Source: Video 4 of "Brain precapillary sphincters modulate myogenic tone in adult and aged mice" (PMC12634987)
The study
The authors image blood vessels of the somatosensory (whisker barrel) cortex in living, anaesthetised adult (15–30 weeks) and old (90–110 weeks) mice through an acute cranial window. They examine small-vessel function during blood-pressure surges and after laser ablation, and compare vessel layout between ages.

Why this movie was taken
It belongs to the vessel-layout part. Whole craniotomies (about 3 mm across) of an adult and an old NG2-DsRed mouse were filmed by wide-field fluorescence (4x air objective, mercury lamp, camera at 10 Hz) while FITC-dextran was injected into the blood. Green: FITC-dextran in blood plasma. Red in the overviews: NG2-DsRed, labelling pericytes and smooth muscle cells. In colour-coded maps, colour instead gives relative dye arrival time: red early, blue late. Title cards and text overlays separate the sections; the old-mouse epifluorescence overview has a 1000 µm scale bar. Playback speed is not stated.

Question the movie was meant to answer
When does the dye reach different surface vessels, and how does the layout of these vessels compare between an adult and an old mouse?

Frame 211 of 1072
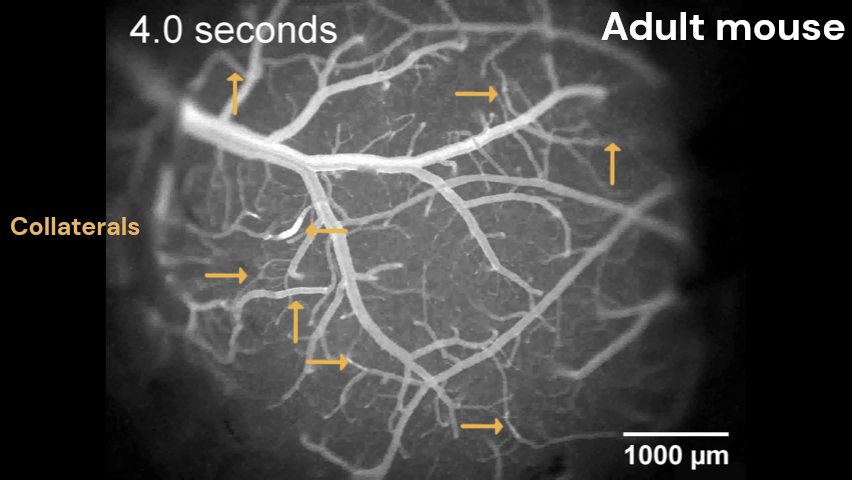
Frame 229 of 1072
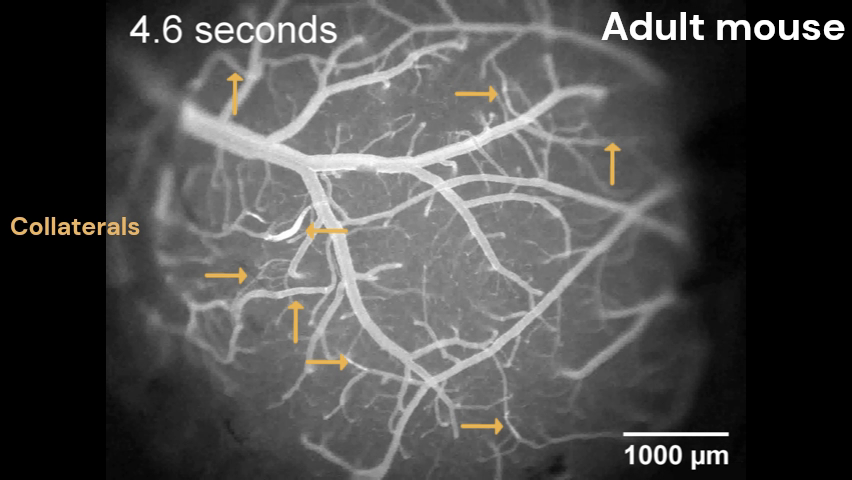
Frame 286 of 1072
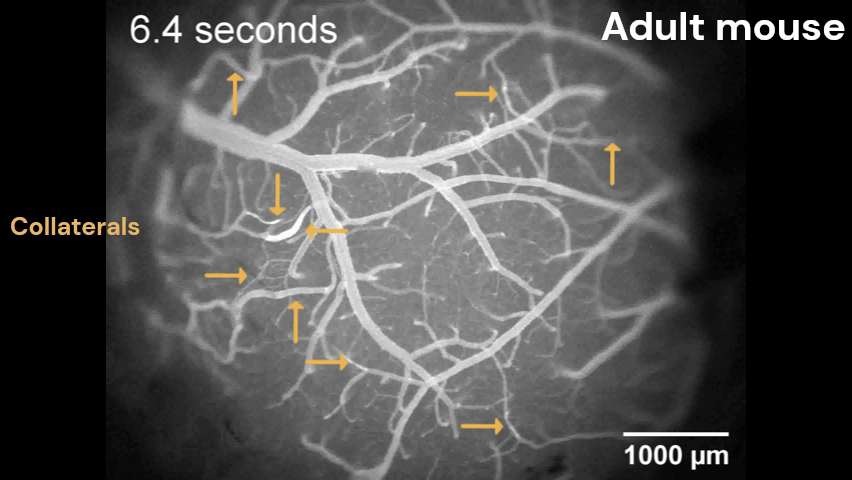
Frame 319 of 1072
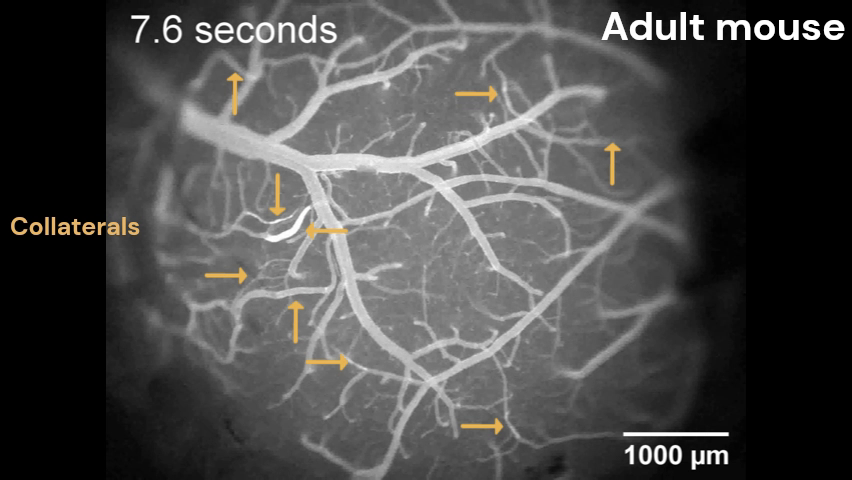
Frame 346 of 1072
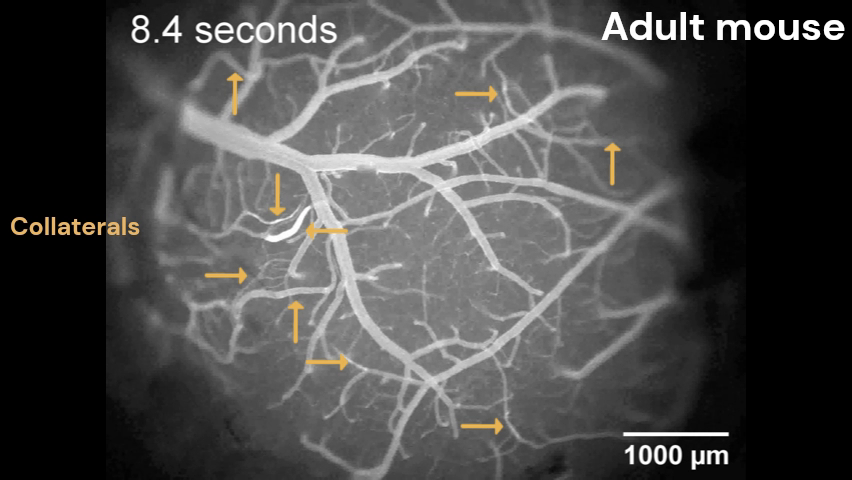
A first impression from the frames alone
Two parallel arterial bridges carry dye in opposite directions. Seen: dye enters the wide collateral from the central artery's side and advances toward the neighbour (about 2.0 to 4.6 s). In the thin bridge, a bright stretch starts on the neighbour's side by about 3.1 s and creeps toward the central artery until about 9.3 s. The two movements seem to overlap around 3.1-4.6 s. Inference: one steady pressure difference between the territories does not easily give both directions. The bridges may attach at points with different local pressures and form a slow loop. Alternatively, the neighbour's later bolus may label only a later phase of a watershed whose net flow is changing, perhaps because the injection itself disturbs pressure. The second reading would make the pial watershed a moving boundary, not a fixed line.

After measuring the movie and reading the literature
Two neighbouring artery bridges fill in opposite directions
In one anaesthetised adult mouse, during one dye injection, two side-by-side surface arteries linking the same two arterial territories fill slowly and in opposite directions at the same time, and the thinner one starts very slowly and then speeds up.

Where two arterial trees meet on the brain surface, small bridging arteries (collaterals) join them. With no blockage, pressures on both sides nearly match, so flow in the bridges is expected to be slow and its direction uncertain. This movie shows two such bridges side by side: one pair, one adult mouse, one injection. The cause could not be tested, since there is no line scan, no repeat injection and no pressure record with this clip.

The observation holds. Kymographs show dye moving through the wide bridge from the central artery to the neighbour, averaging 18 px/s and filling it by 4.0-4.5 s. In the thin bridge dye moves the other way, averaging 11 px/s from 2.9 to 8.9 s. Both fronts advance at once in opposite directions between about 2.0 and 3.6 s at every usable threshold. A third bridge fills toward the central artery in only one second. So among three measured bridges, of nine marked, directions are mixed.

The interpretation is partly supported. One pressure difference between whole territories cannot give both directions, as the first reader said. But the bridges attach to different branches. The wide one ends at a junction that neighbour dye reached by 0.7 s, and its bright column does not pass beyond. A local sink there would draw from both sides. That is inference. A clearly later neighbour bolus is not supported, as both sides rise and peak nearly together.

Some change with time is supported. The thin front goes from 0.4-2.4 px/s at 1-2 s to 9.5-19 px/s at 4-5.5 s. My first fit suggested a near-stall; the threshold sweep shows a gradual start instead. The wide front is not constant either, although video compression adds jitter. Slow oscillation of collateral flow, a pressure shift from the injection, or falling resistance could each explain this. The wide bridge saturates once filled, so its later flow cannot be read, and no reversal was seen.

The source paper measures collateral number and shape; its Fig. 6, Supplementary Fig. 8 and the passages read do not treat flow direction. The nearest paper opened already states that native mouse collaterals have converging, near-zero flow that oscillates toward one tree or the other (PMC6695737). What remains new is the live view of one opposed pair.

Limits: Videos 2 and 5 hold no bolus angiogram, the old mouse shows no comparable bridge, and the scale bar sits poorly with a 3 mm craniotomy, so speeds in µm/s are unreliable. I rate this a clear example of known collateral physiology with a modest open question about second-scale change.

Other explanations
1. Moving watershed, or pressure disturbed by the injection. For: both front speeds vary with time and the thin front is fastest after the wide bridge is nearly filled. Against: no reversal seen in any measured bridge; once filled and saturated the wide bridge cannot be read; no pressure trace. About 35%.
2. Neighbour simply receives its bolus later. Against: neighbour and central branches rise nearly together (at 1.1 s 136 of 171 and 181 of 200 final grey; both peak about 1.9 s), a small lag at most. Under 10%.
3. Uneven washout, autoscaling or codec mistaken for fronts. Against: bright-on-dark edges travel 36 and 72 px after normalisation; direction survives all usable thresholds. Under 3% for direction; short-term speed changes in the wide bridge could partly be codec steps.
4. Diffusion. Against: about 19 µm in 6 s at an assumed D of 30 µm2/s. Under 1%.
5. Thin vessel drains into the vein. Against: fed by an artery; the late bright line appears to cross the vein toward the central branch, but the end is partly hidden. About 10%.
6. Falling resistance as red-cell-poor plasma replaces slow blood. Fits the speed-up and the excess brightness, but trapped peak dye and saturation are not excluded. About 30% as a contributor.

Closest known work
Nearest: PMC6695737 (passages read). It says native mouse collaterals carry converging flow, near zero, oscillating to and fro about 1-10 times a minute toward one or the other tree. Same: slow flow of uncertain direction, with time variation on a scale of seconds. What is left as new: one pair of neighbouring bridges seen filling in opposite directions at once, with one speeding up.
PMC10621965 (passages read): simulation with mouse data; similar pressures on both sides give low baseline collateral flow, and occlusion makes flow one-way and shifts the watershed line. Differs: simulated states, not a live opposed pair.
PMC11526934 (passages read): pial velocity falls toward distal segments before stroke, directions change after occlusion; no opposed resting pair in the passages read.
PMC7067739 (listing only, not opened): collaterals in aged rats during occlusion.

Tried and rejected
True stall then sudden release of the thin front: weakened by the threshold sweep, which shows a gradual start. Constant wide-front speed: withdrawn. Scale and field match from Fig. 6a: withdrawn after enlargement. Backward drift of the bright column in the wide bridge: the inlet brightens 171 to 251 from 3.5 to 8 s and the bright edge creeps back, but the column is saturated and the far edge does not move, so reversal is not shown. Dilation: wide-bridge width mostly 5-7 px, no clear change. Thin-bridge narrowing as cause of the speed-up: no steady narrowing, near the resolution limit. Other late-filling arterial bridges: the adult map flags only these two beyond 2.9 s plus pixels on an arrow overlay; the old map flags text and edge areas. Plasma skimming: left open.

